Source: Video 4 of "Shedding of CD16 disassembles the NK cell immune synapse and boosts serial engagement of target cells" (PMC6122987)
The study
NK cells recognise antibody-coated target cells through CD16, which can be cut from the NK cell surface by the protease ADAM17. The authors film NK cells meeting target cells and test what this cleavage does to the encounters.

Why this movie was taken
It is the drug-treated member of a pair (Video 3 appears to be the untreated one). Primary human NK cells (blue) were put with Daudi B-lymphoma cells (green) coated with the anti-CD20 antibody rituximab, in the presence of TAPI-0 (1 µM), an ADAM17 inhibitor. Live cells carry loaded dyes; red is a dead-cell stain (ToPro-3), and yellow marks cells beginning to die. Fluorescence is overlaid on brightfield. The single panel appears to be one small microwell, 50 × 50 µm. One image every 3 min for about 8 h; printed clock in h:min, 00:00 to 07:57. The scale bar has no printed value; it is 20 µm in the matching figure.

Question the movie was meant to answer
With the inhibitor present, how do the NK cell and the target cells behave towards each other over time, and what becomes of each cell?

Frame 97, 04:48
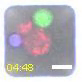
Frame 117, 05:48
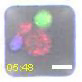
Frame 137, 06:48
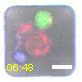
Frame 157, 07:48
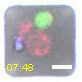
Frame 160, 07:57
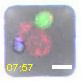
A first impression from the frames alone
A ToPro-3-positive strand reaches from the second corpse to the NK anchor, so corpse chromatin may be part of the leash. Seen: the second corpse is a compact stained body for hours. From about 05:48 a thin stained arm extends from it to the near end of the NK cell. It curves toward the NK strand during the excursion (06:06 to 06:48) and still joins them at 07:15 to 07:57. Established: ToPro-3 binds nucleic acid, and DNA from permeabilised cells is sticky and can be drawn into strands. Inference: part of what holds or recoils the NK cell may be DNA or nuclear debris pulled from the corpse, not only uncleaved CD16 on rituximab. If so, failure to detach would be partly a property of the corpse, and ADAM17 inhibition would not be its only cause. Stained membrane debris, or ToPro-3 signal spilling over an NK retraction fibre, could look similar.

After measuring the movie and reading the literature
A stained stub joins corpse and tethered killer cell
In one drug-treated microwell, a short dead-cell-stained stub of a killed lymphoma cell touches the spot where the killer cell stays attached, but the movie cannot show what the stub is made of or whether it holds the cell.

What cannot be tested comes first: this is one NK cell in one well, as a merged low-resolution file. There is no DNase, histone label, blockade or separate channel, so neither the material nor the load-bearing role of the red arm can be settled.

An NK cell in a drug-treated microwell kills two antibody-coated lymphoma cells, stays beside both corpses for hours, walks off on a thin leash and returns. The first reader saw a ToPro-3-stained strand joining the second corpse to the leash and proposed that spilled chromatin helps hold the cell.

A stained stub is there late on. It stands clear of the larger corpse in 18 of 19 frames from 142 to 160, whichever blue correction is used, and appears in Fig. 7C at 480 min. The well does not drift.

Its start is undecided. Red lay at its root in all 74 frames from 43 to 116, beneath the NK cell's edge, which suggests unmasking. Yet a separate arm was resolved in only 14 of those frames and in 5 of 6 from 117 to 122, which fits the first reader's 05:48.

A stained strand along the leash is not confirmed. A separate arm shows in 1 of 13 stretched frames, 129-141. The inner leash is pink but almost never redder than both its sides, because the large corpse lies next to it. Only at its outermost row is red at background in most frames (above 15 in 2 of 20), while the blue NK signal continues. The leash is therefore at least largely NK cell material.

The stub is redder after the NK cell returns. Bunched debris could do this; so could chromatin at the anchor, or a dying NK fragment. NK cells carry red of their own early, which fades, and one that dies attached turns pink in Fig. 7H. The compact core of the corpse shows no convincing movement with the NK cell.

The untreated well shows no arm, 0 of 1. In microwells, TAPI-0 impairs detachment from living and dead targets, and uncleavable CD16 does too, so a corpse is not required. In Matrigel, however, the effect is significant only after target death (Fig. 9D), which leaves room for a corpse contribution. NK-target membrane tethers are known; I found no paper on target DNA tethering NK cells.

Most likely, an NK membrane tether is anchored beside stained debris (60%, inferred). DNA as part of the leash is about 12%.

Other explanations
1. Corpse DNA/chromatin forms part of the leash (first reader), about 12%. For: arm joins corpse and anchor; separate arm first common near 05:48; inner leash pink; red varies with NK position. Against: outermost leash row at background; no separate arm in 12 of 13 stretched frames; corpse core shows no convincing pull (y correlation 0.27, p=0.08; x -0.15, p=0.33; centroid SD no larger than in frames 70-99). ToPro-3 stains nucleic acid in any leaky fragment (established), so it cannot identify chromatin strands.
2. Red at the anchor is the NK cell's own: early pink or a dying, ToPro-positive NK fragment, about 18%. For: strong NK red before any death (main frame 1, 95th percentile 78; Video 3 frame 1, 56); NK shrunken and dark-edged at the end; a TAPI-0 NK cell that dies attached turns pink in Fig. 7H. Against: NK red had faded (Video 3, 8 by frame 50; main free body 9-11 at 130-142); the late arm is continuous with the corpse.
3. Overlap or colour bleed from corpse 1 as the whole explanation, about 10%. It can explain most pink at 123-141, since red there rarely exceeds both sides. It cannot explain the late stub with its dark gap (18 of 19 frames), also in Fig. 7C.

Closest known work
Nearest for the tether: PMC3480409 (opened in part): thin membranous nanotubes between NK cells and susceptible targets, promoted by CD2. Same: NK-target strand. Differs: no antibody, ADAM17 inhibition or stained corpse in the passages read.
Nearest for the experiment: PMC6122987 (source, opened): same well; failed detachment reported and credited to unshed CD16; stub and leash not discussed.
PMC8008054 (opened in part): TAPI-0 reduces detachment from anti-CD20-coated targets; no corpse strand found with the search words.
PMC5293257 and PMC6121671 (not opened, abstracts): neutrophil DNA traps as adhesive substrate for tumour cells; no NK cell or killed target.
Left as new: only a dead-cell-stained stub at the anchor of one NK tether. Searches for target DNA tethering killer cells returned no such paper; titles and abstracts only.

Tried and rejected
Drift and repeated frames: not found. My first claim that onset at 05:48 is refuted: withdrawn, because a separate arm was resolved in only 14 of 74 frames before it and 5 of 6 just after. My first claim that the outer half of the leash lacks red: narrowed to its outermost row (8 of 18 frames still above 15 at row 44). NK cell visibly tugging corpse 2: no convincing correlation. Radial profiles of corpse 1 as bleed control: confounded by corpse 2 and the NK cell. Distance correlation -0.73: not counted as mechanical evidence, since differences give -0.23, p=0.16. Blue subtraction is approximate; three factors gave the same late result.

